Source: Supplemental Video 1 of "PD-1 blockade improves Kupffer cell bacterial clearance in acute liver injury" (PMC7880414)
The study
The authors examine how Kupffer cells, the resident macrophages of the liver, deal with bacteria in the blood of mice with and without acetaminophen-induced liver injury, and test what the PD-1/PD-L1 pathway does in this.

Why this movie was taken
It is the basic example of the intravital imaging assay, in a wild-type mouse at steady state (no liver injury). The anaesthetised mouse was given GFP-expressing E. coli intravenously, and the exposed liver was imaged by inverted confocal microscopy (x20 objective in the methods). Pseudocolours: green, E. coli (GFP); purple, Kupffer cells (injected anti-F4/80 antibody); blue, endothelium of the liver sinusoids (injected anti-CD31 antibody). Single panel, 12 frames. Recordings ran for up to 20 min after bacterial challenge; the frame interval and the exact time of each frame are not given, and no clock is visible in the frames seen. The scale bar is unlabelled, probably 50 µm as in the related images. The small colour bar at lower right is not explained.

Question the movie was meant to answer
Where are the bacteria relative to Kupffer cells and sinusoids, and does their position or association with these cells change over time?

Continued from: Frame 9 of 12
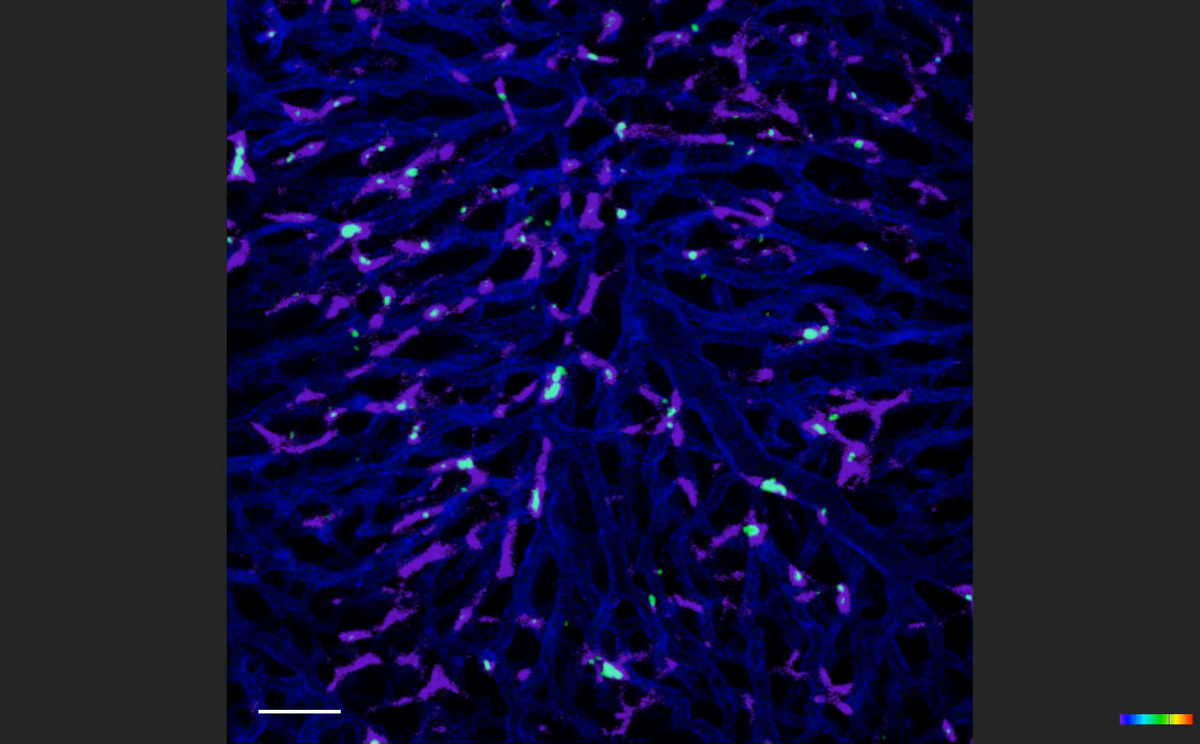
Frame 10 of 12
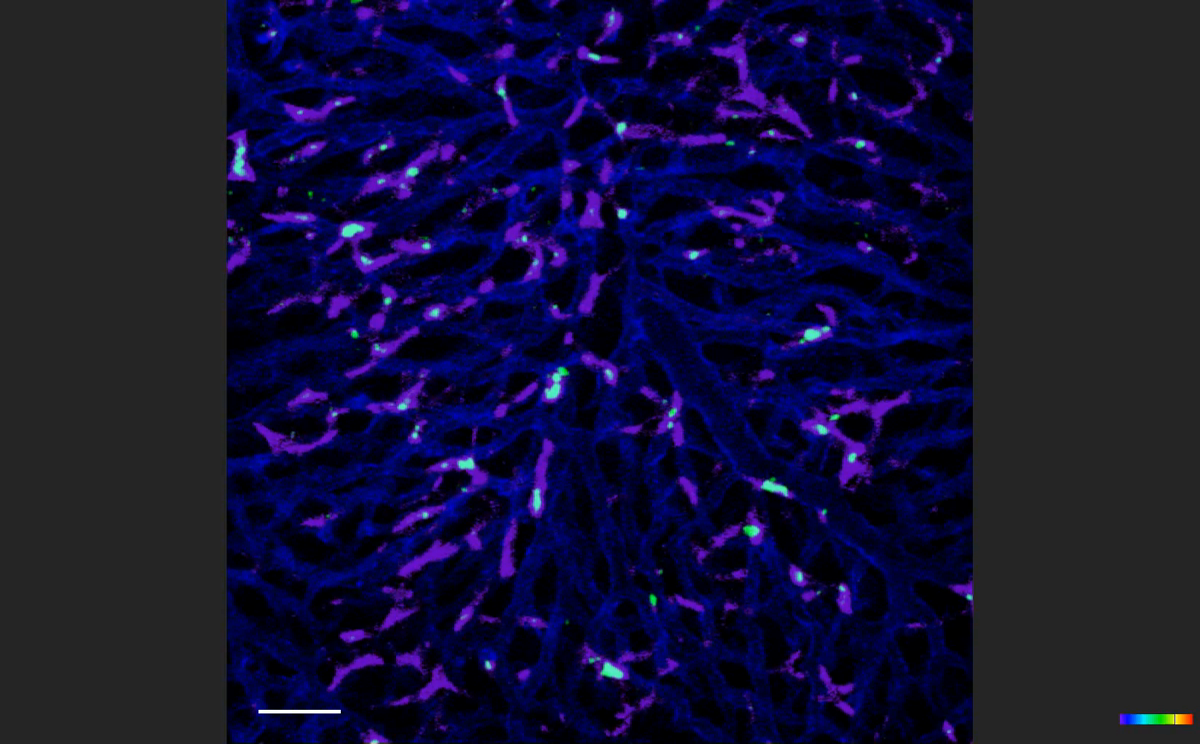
Kupffer cells go on storing their main loads: every large GFP-positive cluster, including those beside the central vessel and along its branch, stays on the same F4/80-positive cell at similar brightness.

Among single bacteria, the balance tips toward cell-associated spots. Two isolated spots beside the curved cell group just left of the central vessel are gone or barely visible, while spots on those cells appear or sharpen. Likewise, the second spot of the left-hand pair fades as one shows on a Kupffer cell nearby, and the isolated spot right of the central vessel, back last frame, is almost lost again. Local capture is possible, but no bacterium is seen making the move. Because spots in separate parts of the field switch together, and much as they did in frames 6 to 8, a depth shift is the better explanation.

The speck in the broad cell near the top of the central vessel is brighter, so its dimming last frame was probably not release. Of the two isolated lower spots, each beside a small scrap of F4/80, one is unchanged and the other is dimmer.

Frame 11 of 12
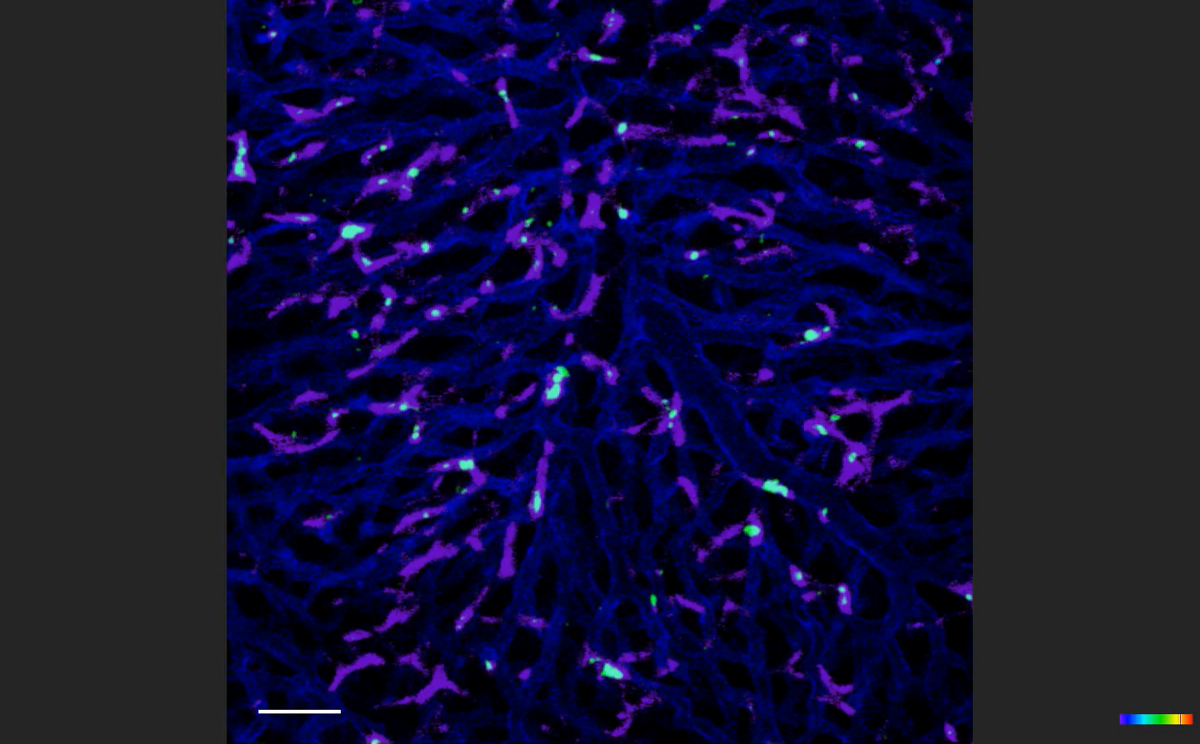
Kupffer cells keep their main bacterial loads, while the single-bacterium fringe reverses much of last interval's change. Beside the curved cell group left of the central vessel, the isolated GFP spots are back, and spots on two of the curved processes have dimmed. Likewise, the faint partner of the held left-hand spot returns as the spot on the nearby F4/80-positive cell weakens. These paired reversals argue against my frame 10 suggestion of local capture: the bacteria more likely stay at slightly different depths, with the imaged depth favouring one set and then the other.

The large clusters beside the central vessel and along its branch are unchanged. One in the right-hand sinusoids looks smaller and more clearly separate from its small neighbouring spot, but it remains on the same cell, so a single frame cannot show digestion or release. The brighter isolated lower spot also persists at the tip of a small F4/80-positive scrap, so it is firmly held, perhaps by a Kupffer cell that is mostly out of view.

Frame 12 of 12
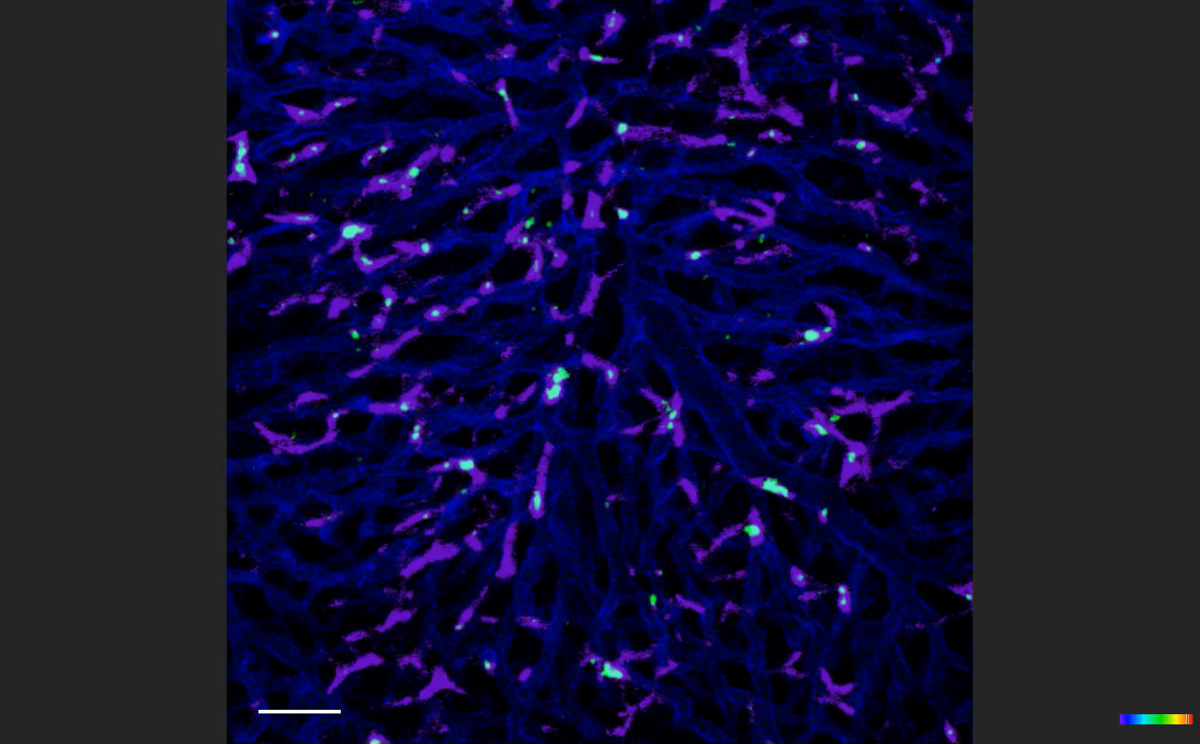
Kupffer cells end the movie still holding their main loads. The large GFP-positive clusters beside the central vessel, along its branch and in the outer sinusoids remain on the same F4/80-positive cells, with no visible hand-over. The right-hand cluster is still the smaller size it reached last frame, beside its separate neighbouring spot on one cell, and there is no sign that it is being released.

The fringe still flickers. One isolated spot right of the central vessel dims as another appears nearby, and the speck in the broad cell near the vessel's top is brighter. With no track linking these spots, arrival, release and a depth shift remain open. The isolated spots beside the curved cells persist with little F4/80, so some bacteria are probably held away from visible Kupffer cells; the brighter lower spot is also still there, but it touches a small F4/80-positive scrap.

Overall, most bacteria were already on Kupffer cells at the start, and that association is stable, although loads on a few cells, such as the slender upper one, shifted by several micrometres along them. This movie cannot separate binding from engulfment, and retained GFP does not prove the bacteria are alive.

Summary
Kupffer cells filter blood from fixed posts along the CD31-lined sinusoids. From other work, they bind passing bacteria with surface receptors, then engulf and digest them (PMC13722319). The companion 3D movie shows this same field at a clock time of 1 min 35 s and best matches frame 3; with the time bar, that puts frames about 47 s apart and the movie at about 8.7 min. The delay from injection is unknown. By frame 1, about nine in ten visible GFP-positive *E. coli* spots already touched F4/80, some in multi-bacterium clusters, so the main capture phase was largely missed. From frames 1 to 12 the large clusters stayed on the same cells, with no hand-over or cell crawling, and their combined area changed little. Loads on a few cells shifted by several micrometres along them. Small spots were less constant, and many switched together across the field (frames 6 to 8 and 10 against 9, 11 and 12), so small depth shifts caused much of this. A bacterium lost at frame 5, and spots seen in only one frame, could be release or transit. The movie shows retention after capture, not first contact or killing.

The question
Largely answered for clusters. Most bacteria are associated with Kupffer cells within the sinusoidal network; roughly one spot in ten lies clear of F4/80. Frames 1, 4, 7, 9 and 12 show that the clusters keep their host cells, well beyond the 2 min the authors required to call a bacterium captured. For single bacteria the answer is unclear (frames 5, 8, 10 and 11), because unlinked spots and changing depth prevent tracking. This movie alone cannot separate binding from engulfment or date capture. The 3D rendering places the large clusters within the F4/80 surfaces at frame 3, which supports engulfment, though a smoothed surface is not proof. With no comparison group, the movie does not test PD-1 or injury.

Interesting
First, Kupffer cells share the load unevenly: some hold clusters while well-labelled cells in the lower-left sinusoids show little or no GFP throughout. This could reflect local flow, receptor levels or bacterial clumping. I am confident of the pattern in this field, not its cause. Volume imaging with flow tracers and receptor staining, starting before injection, would test it.

Second, held bacteria can move on their host. On a slender upper cell the load moved about 7 µm toward the cell's middle from frames 1 to 8; on an upper right-hand cell one slid about 5 µm from frames 1 to 6; and two spots on a left-hand cell closed from about 7.5 to 5 µm at frame 8. Intracellular transport or surface drawing-in would both fit; in other work, Kupffer cells caught particles on protrusions and took up to 10 min to internalise them (PMC9525399). The movement is clear, its mechanism is not. Faster z-stacks with a membrane and phagosome marker would test it.

Third, the clusters' GFP does not clearly fade, although total GFP falls by about 12%, mostly in small spots, while CD31 signal falls by about a quarter, probably through bleaching. Because acidity dims many GFPs, the bacteria may be surface-bound or in phagosomes not yet acidified. My confidence is low, since clusters are displayed near maximum brightness and could hide partial loss. Bacteria carrying a pH-sensitive dye plus a pH-stable reporter, with viability counts, would test this.

